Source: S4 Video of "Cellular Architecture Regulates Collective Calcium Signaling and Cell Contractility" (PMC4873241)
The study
The authors grow human umbilical vein endothelial cells (HUVEC) as individual cells, monolayers, self-assembled capillary-like networks or micropatterned networks, and ask whether the way the cells are arranged matters for their calcium signalling and their mechanical response to histamine. They combine cell patterning, drugs and a computational model.

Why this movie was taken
It is part of the test of how a whole network responds to histamine. HUVEC were seeded on Matrigel, where they form a capillary-like network, and were treated with 5 µM histamine. There is a single panel, with no coloured marker, clock or scale bar. The caption says fluorescence, but the frames look like grey transmitted light, as in the paper's bright-field images of these networks. Field of view 860 by 688 µm. The stated duration is 250 s; the caption gives 5 frames per second, but the file has 50 frames, so one frame about every 5 s is more likely. The exact moment of histamine addition is not marked.

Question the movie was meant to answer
Do the shape and position of the cells, and the area covered by the network, change or stay the same during histamine treatment, and if they change, where?

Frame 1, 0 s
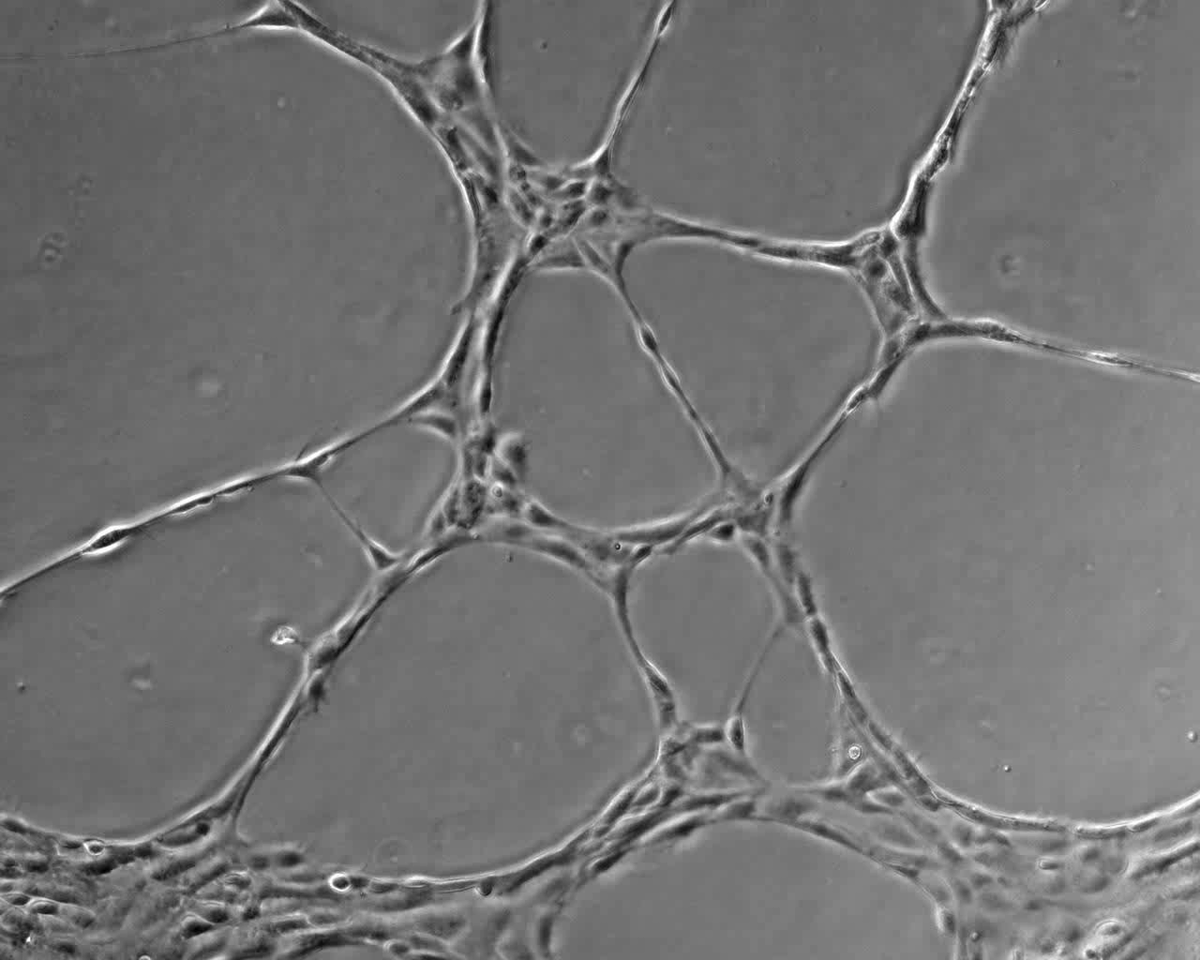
Endothelial cells on Matrigel have pulled themselves into a capillary-like network: elongated cells join end to end in cords, cords meet at multicellular nodes, and cell-free gel fills the meshes between them. In such cultures, cells build this pattern by spreading, gripping the soft matrix through integrins and pulling on it with actomyosin, while VE-cadherin junctions pass tension from cell to cell.

Histamine probes that balance. In HUVEC it acts mainly through H1 receptors, Gq and phospholipase C; IP3 releases stored calcium, and calcium-calmodulin together with Rho kinase can raise myosin activity. In monolayers this can pull junctions apart and open gaps. The question is whether cells already drawn into cords shorten, shift or let go, or whether the network holds its shape.

At this point the network is intact and apparently under tension. Thin cords run nearly straight between nodes, some only about one cell wide with the cell body bulging as a spindle, while thicker multicellular borders curve smoothly around the large meshes, as expected if cords pull on one another. The finest bridges, such as the strand linking two neighbouring cords in the close-up, probably have the fewest adhesions and would be sensitive places to look for retraction. Contrast comes from cell thickness and edges, so calcium itself is not visible, and histamine may or may not already be present.

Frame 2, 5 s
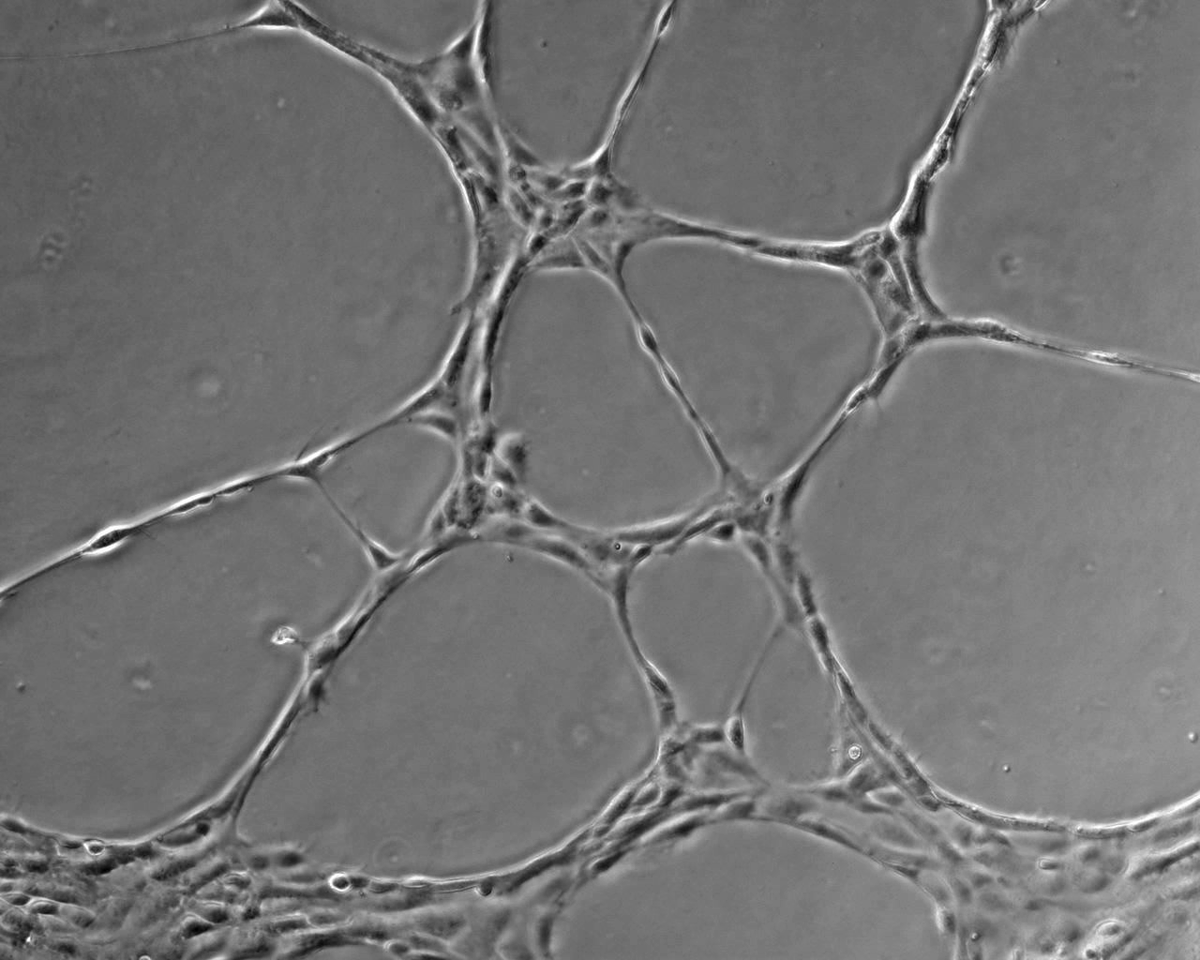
The network holds its shape over these 5 s: the cords around the large mesh keep their course and thickness, the spindle-shaped cells stay in place, and the fine bridge between neighbouring cords remains attached at both ends. No cell visibly shortens, rounds up or lets go, so the cells' pull and the resistance of their junctions and the gel appear to remain in balance. The smoother look of the cell-free gel is an image-compression difference, not matrix remodelling.

This does not yet show that the network resists histamine. In HUVEC, calcium can rise within seconds of H1 receptor activation, but myosin phosphorylation and visible shape change usually take tens of seconds to minutes. Calcium signalling could therefore already be under way without displacing a cord, or histamine may not have reached the cells. For now, this interval serves as a reference for later retraction.

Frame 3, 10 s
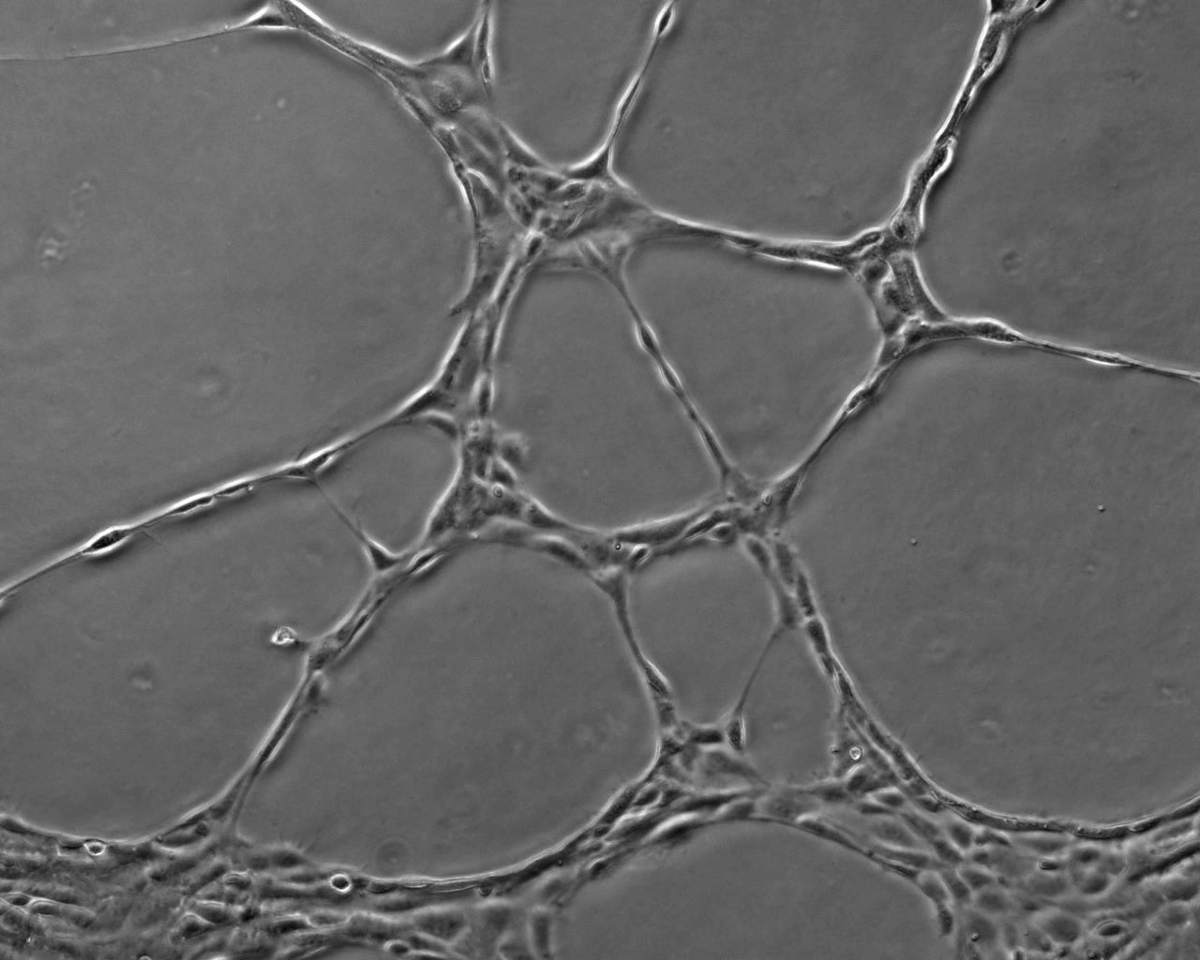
The network still holds its architecture. The cord bordering the large mesh keeps its curve and its contacts, the fine bridge beside it stays attached at both ends, and the spindle-shaped cells have not moved along their cords. The cells therefore show no net contraction that would shrink the covered area.

Cell outlines in the nodes and the multicellular sheet look crisper, but this appears across the field together with a darker background. A change in focus or illumination explains that better than cells rounding or junctions opening.

The fluid above the cells probably moved: loose particles over the gel are displaced or gone, while round bodies attached to the cords stay put. Adding histamine could cause both this and the optical shift, but neither proves it. If histamine did arrive now, receptor activation and calcium release may be starting, with too little time for myosin to reshape the cords.

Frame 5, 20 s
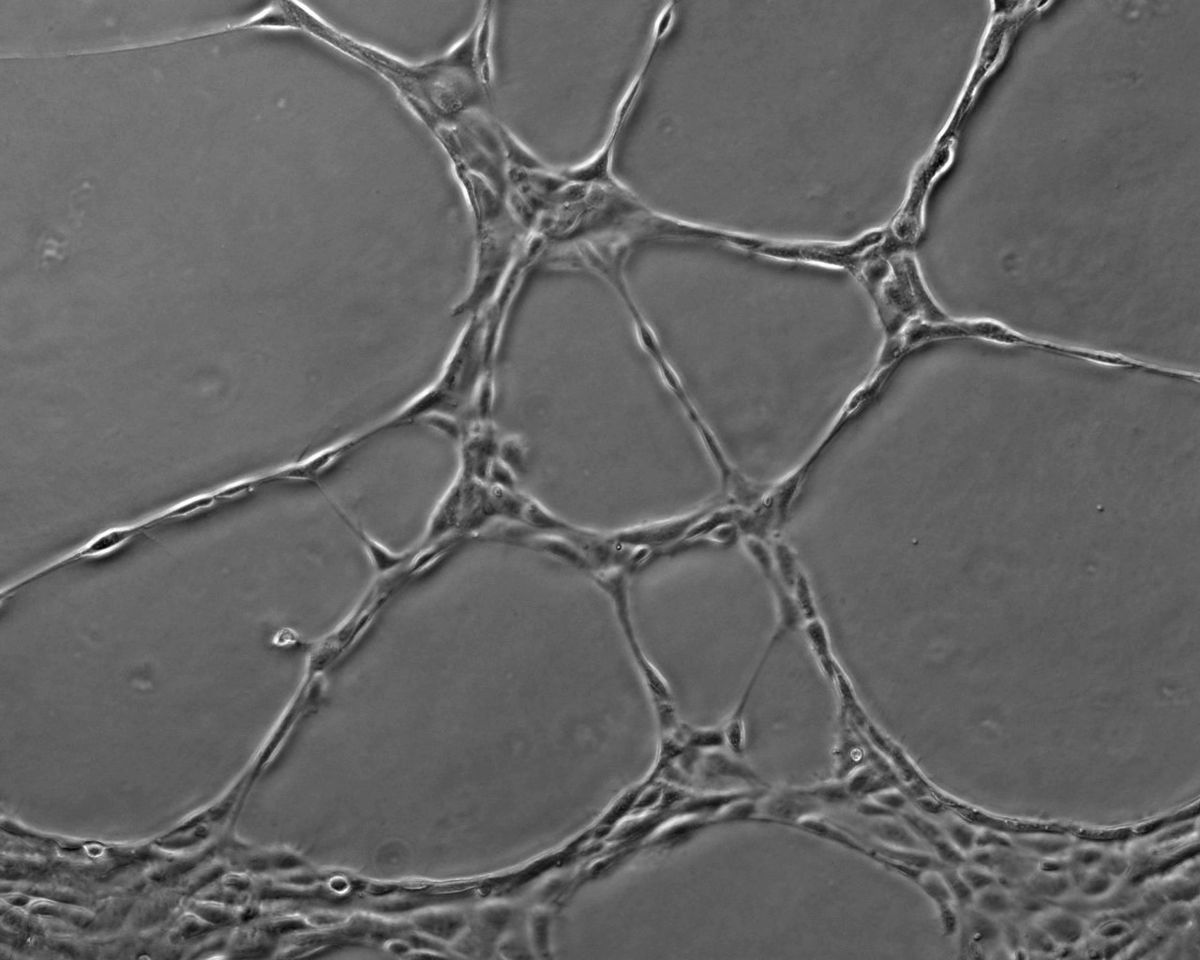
The network has begun to strain, only about 10 s after the disturbance. Half of the tracked cell regions move 1 µm or more, and they do not move together: the blunt cell edge beside the large left-hand mesh draws away from the open gel by nearly 2 µm, the right-hand node shifts outward by about 1 µm, and cells where the lower cords join the sheet move toward the sheet. The upper spindle-shaped cells of the central cord barely move. No connection breaks.

Such small steps matter because this same field, in the companion HBSS recording, moves less than 0.1 µm over a similar interval. Stage drift would carry all regions the same way, so the cells and their gel are probably being deformed by a changing balance of pull.

If histamine arrived with the disturbance, this onset is early but plausible for calcium-driven contraction: in the companion calcium recording of another network, the signal climbs across the cords within about 3 s. Neither calcium nor myosin is visible here, and a mechanical effect of added fluid remains possible.

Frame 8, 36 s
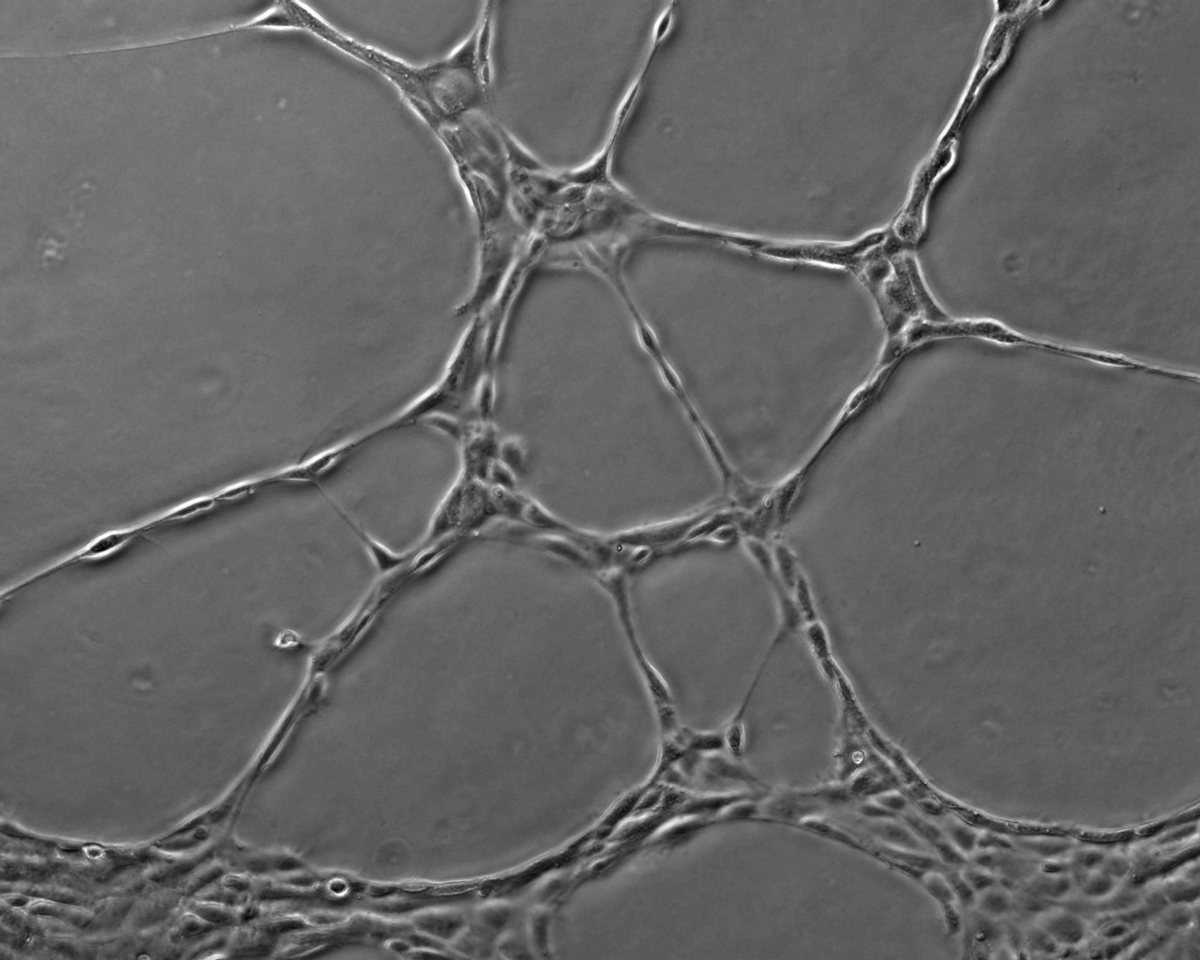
The network keeps all its connections while the cells go on pulling it into a slightly different shape. Over these 16 s the median cell region moves a further 1.4 µm. The blunt cell edge retreats another 2 µm or so from the large left-hand mesh, and the last spindle-shaped cell of the free-ended upper cord moves about as far toward its node. The lower cord of that mesh moves the other way, so the mesh widens, while the lower junctions move toward the sheet. The upper part of the central cord moves least.

These opposing movements cannot be stage drift. They suggest that cords and nodes yield unequally to added tension, according to their anchorage and neighbours. The area occupied by cells and their bright edges also shrinks slightly, by 2-3% since 10 s, although that estimate is sensitive to contrast.

Cells in the nodes look more granular, but no gaps open, so junctions appear to transmit the pull rather than fail. Myosin activation soon after calcium release is the likely cause, though the images report only the deformation.

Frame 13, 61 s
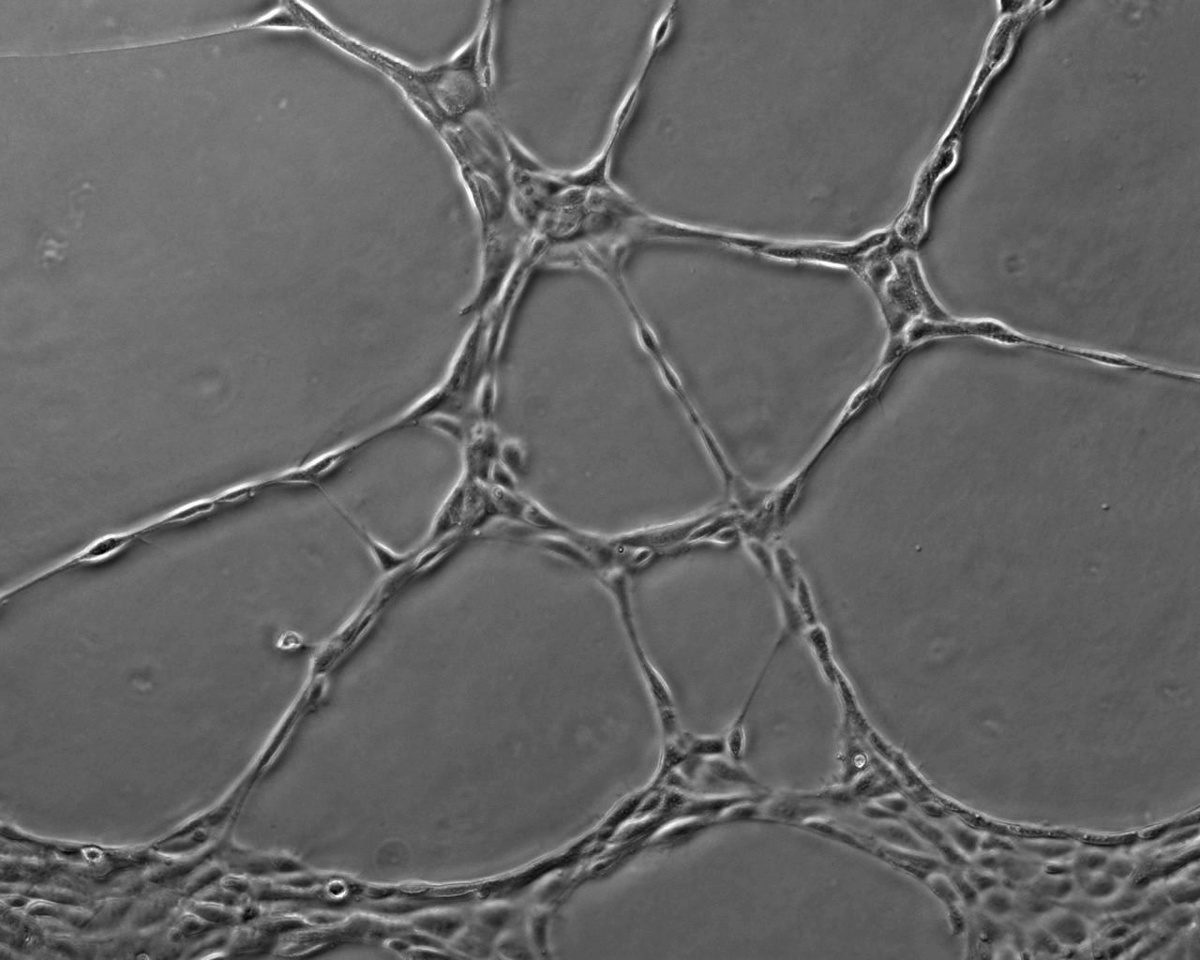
The cells continue to shorten and shift their network without letting go. In these 25 s the last spindle-shaped cell of the free-ended upper cord moves about 4 µm toward its node, and the blunt edge beside the large left-hand mesh retreats another 2 µm. The lower cord of that mesh moves the opposite way. The two nodes joined by the upper horizontal cord each move only about 1 µm, probably because several cords hold them against one another. Both fine bridges stay attached.

The gel probably deforms too. Particles over it move in different directions: one far inside the large mesh has moved less than 1 µm since the disturbance, whereas those nearer cords or nodes have moved 1.5-3 µm. That fits cells dragging a soft matrix; HUVEC and Matrigel also move together during network formation (PMC6834294). Slow settling of loosely held particles could contribute.

The estimated covered area is now nearly 4% below its value at 10 s. If histamine arrived then, most of the area change has taken under a minute, consistent with a fast contractile response rather than slow migration.

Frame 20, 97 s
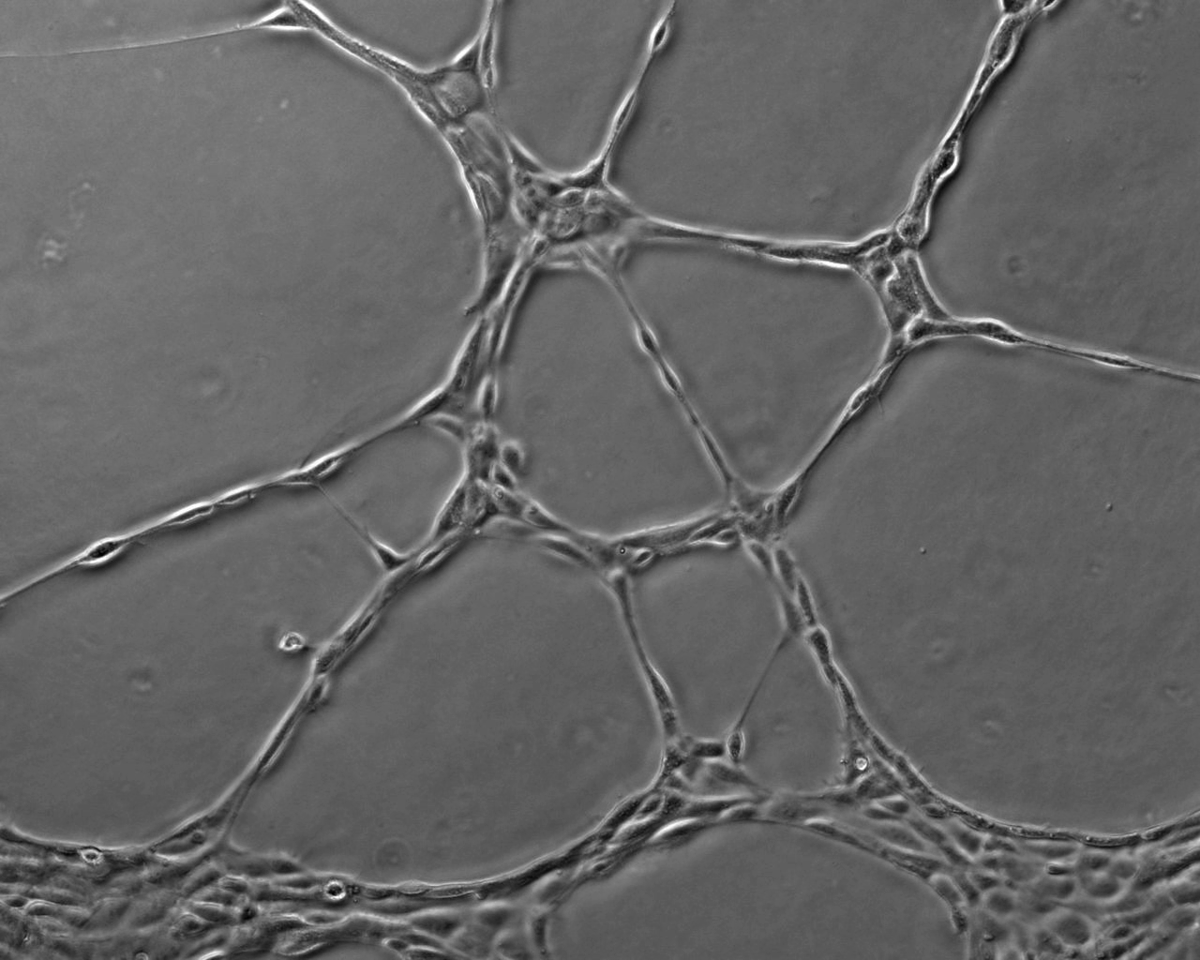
The contraction continues but is losing speed: the median cell region moves 1.4 µm in these 36 s, a rate well under half that around 20-36 s. The free-ended upper cord is now the clearest site of shortening. Its last spindle-shaped cell moves about 5 µm toward the node, faster than the cord's base moves, so the stretch between them becomes about 3 µm shorter.

Around the large left-hand mesh, the blunt edge and cells of the upper-left junction retreat by roughly 2 µm while the lower cord moves outward on the opposite side. The mesh therefore widens. In the central cord, the lower cells slide about 3 µm toward the lower node while the upper ones move 1 µm, so some cells are being stretched rather than shortened.

The network keeps its fine bridges and opens no visible gaps. A probable reading, if histamine arrived near 10 s, is that the cells contract together: where they have a weak anchor they shorten, and where neighbours pull on both ends they are held or extended. Slowing could mean that the gel and opposing cords are nearing a new force balance.

